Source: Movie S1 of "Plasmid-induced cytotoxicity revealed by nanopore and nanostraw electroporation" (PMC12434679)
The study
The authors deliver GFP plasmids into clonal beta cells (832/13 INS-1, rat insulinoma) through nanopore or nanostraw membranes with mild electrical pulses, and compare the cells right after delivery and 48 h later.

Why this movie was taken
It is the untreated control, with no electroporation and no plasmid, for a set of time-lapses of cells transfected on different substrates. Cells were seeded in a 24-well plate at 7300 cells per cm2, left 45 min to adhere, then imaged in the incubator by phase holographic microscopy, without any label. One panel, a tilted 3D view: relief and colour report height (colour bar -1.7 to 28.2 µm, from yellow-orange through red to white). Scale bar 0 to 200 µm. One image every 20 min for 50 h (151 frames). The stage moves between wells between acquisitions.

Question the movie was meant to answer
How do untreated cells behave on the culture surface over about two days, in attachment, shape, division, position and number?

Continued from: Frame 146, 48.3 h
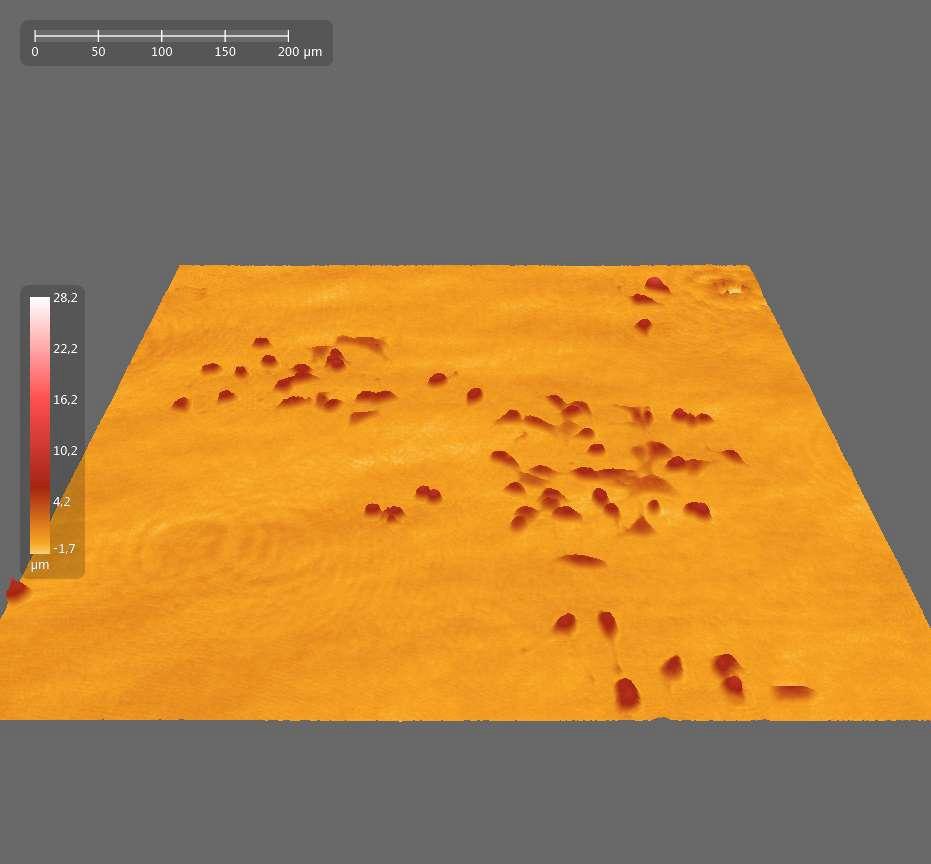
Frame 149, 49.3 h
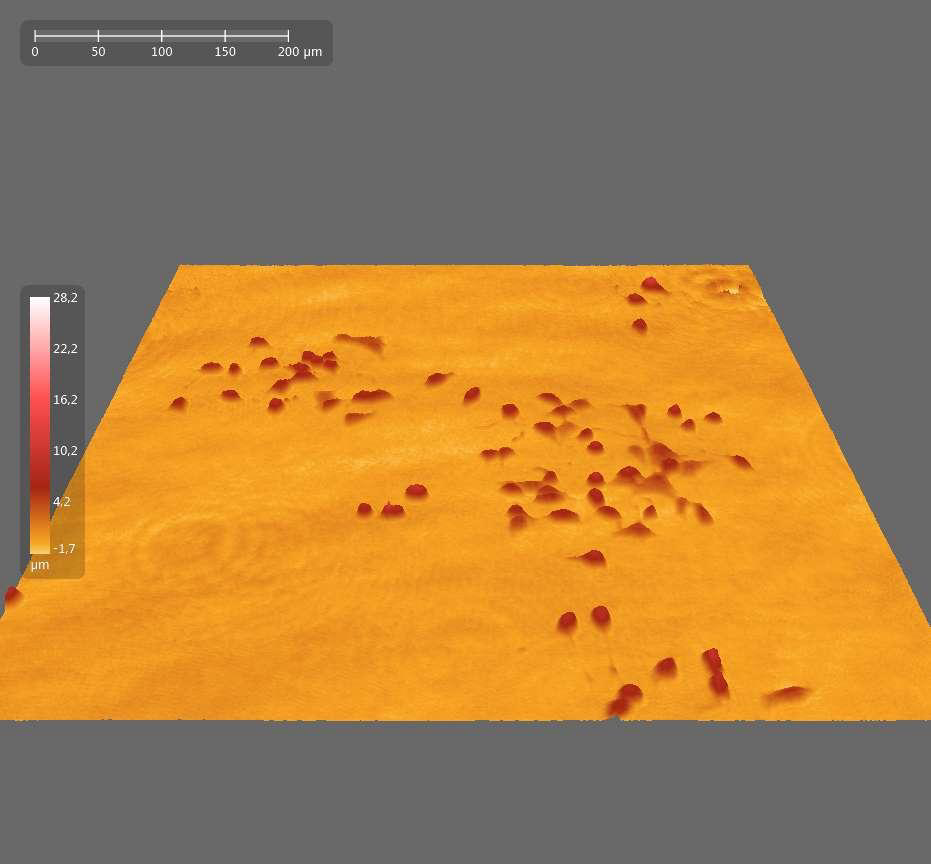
Division probably continues, but one sign from 48.3 h has reversed. The second member of the strand-bearing pair loses its two lobes by 48.7 h and is a single dome again at 49.0 h. That weakens my near-synchronous sister argument, although its partner's two bodies stay parted. A better candidate is the cell at the original patch's outer side, facing that pair: it shortens into a compact dome at 48.7 h, lengthens into a bar at 49.0 h and is two smaller bodies by 49.3 h. With no neighbour joining it, rounding and cytokinesis fit.

Within the patch, a long cord breaks by 48.7 h and its cells recoil into domes, probably as tension overcomes a contact. The outer row opens into three separate cells.

Below the patch, the spindle bunches toward one end in the last 20 minutes, leaving a thin tail, consistent with rear retraction. Near the edge, a tailed cell rounds as its strand thins, and the larger dome reopens into two bodies, so its merger was probably stacking.

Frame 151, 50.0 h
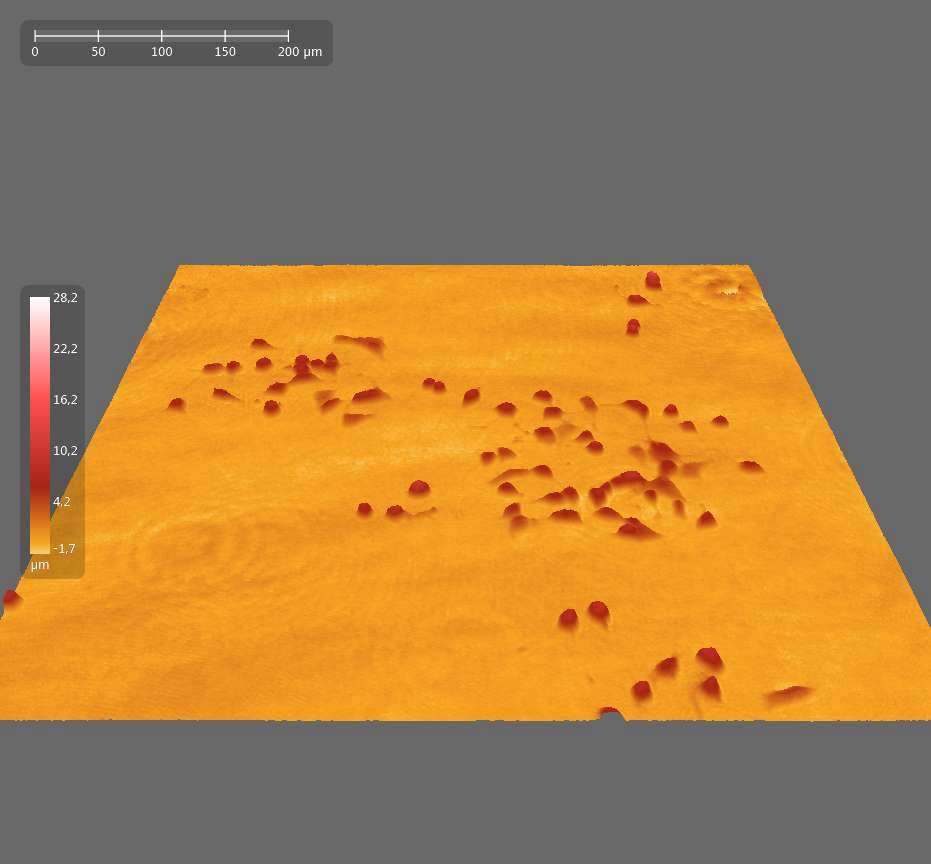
Division probably continues to the end of the recording. The clearest case is the isolated cell between the far group and the original patch: it shortens from an elongated shape into a dome by 49.7 h and is two small touching bodies at 50.0 h, with no neighbour arriving, as rounding and cytokinesis would give. A far-corner cell also turns two-lobed, but its outcome is unseen. The two bodies at the patch's outer side stay apart, supporting the division suggested at 49.3 h.

The tailed cell below the patch reaches the patch's near edge by 49.7 h and then merges into a broader mass. Tens of micrometres in 20 minutes suggests sudden rear release or recoil, not steady crawling. Near the edge, two touching pairs part.

The field now holds roughly sixty to seventy bodies, against about fifteen at the start. Division probably contributed substantially, but capture, unstacking and boundary crossing prevent a doubling-time estimate. Many cells remain domed, and no cell death is clear.

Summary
Insulinoma beta cells settle between grip on the plastic and cohesion with one another, and division then adds cells. At 0 h about fifteen cells sit as domes. By 2.7 h a loose cluster compacts into a mound, probably through cadherin adhesion and cortical tension, while poorly attached cells drift and are captured. From about 9 h the mound puts out extensions, and by 14.7 h it has flattened. Integrin grip and actin-driven traction probably outpaced cohesion. After 20 h cells leave groups, trail retracting tails and rejoin others. From 26-28 h single cells round up and split in two, one leaving a thin bridge between equal halves, the clearest sign of division. From 35 h the patch becomes cords around open gaps, as traction probably stretches persisting contacts; some cords later snap and recoil. At 50 h roughly sixty to seventy bodies occupy the field, as singles, pairs and open groups. Many remain domed, and no death is clear.

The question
The movie answers partly. Untreated cells attach over the first hours and spread unevenly (0-14.7 h), alternate between domes, spindles and flat shapes, and shift position continually by crawling, regrouping and drifting. Groups stay in the same broad regions (24.3, 37.3, 44.7 and 50.0 h) while loosening and exchanging members. Number rises roughly fourfold, which would be about two doublings in 50 h if division alone caused it. Division is best supported in cells touching no neighbour (26.0-26.7 h, 26.7-28.3 h, 32.3-33.0 h, 49.7-50.0 h), but DNA is invisible and frames are 20 min apart. Capture, unstacking and boundary crossing prevent a division rate. Several two-lobed bodies were cells that had merged earlier and parted again. One field of one sample, possibly misassigned, cannot show typical behaviour.

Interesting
First, an isolated cell split by 28.3 h and one of the resulting pair split again at 50.0 h, a cycle of about 22 h, quick for a line usually described as doubling in a day or more. A far-corner cell that stayed a dome for 26 h also divided, suggesting little need for wide spreading. Confidence is moderate, since it rests on single lineages; H2B or FUCCI reporters with lineage tracking would test it.

Second, the first group compacts before it disperses, and later groups reverse repeatedly. Cohesion may win until substrate adhesions mature. Confidence is high for the sequence, low for the mechanism. E-cadherin blocking, integrin blocking and laminin coating, with traction microscopy, would separate the forces.

Third, some cells round fully and then re-spread without dividing (47.3-48.3 h), and merged cells part as if they had divided (34.0-34.3, 38.0-38.7, 42.7-43.0 h). Actomyosin contraction, recoil and stacking could explain this, so shape alone may mislead when judging division or delivery damage. Confidence is moderate; live actin and chromatin imaging, with blebbistatin and a viability dye, would test it.

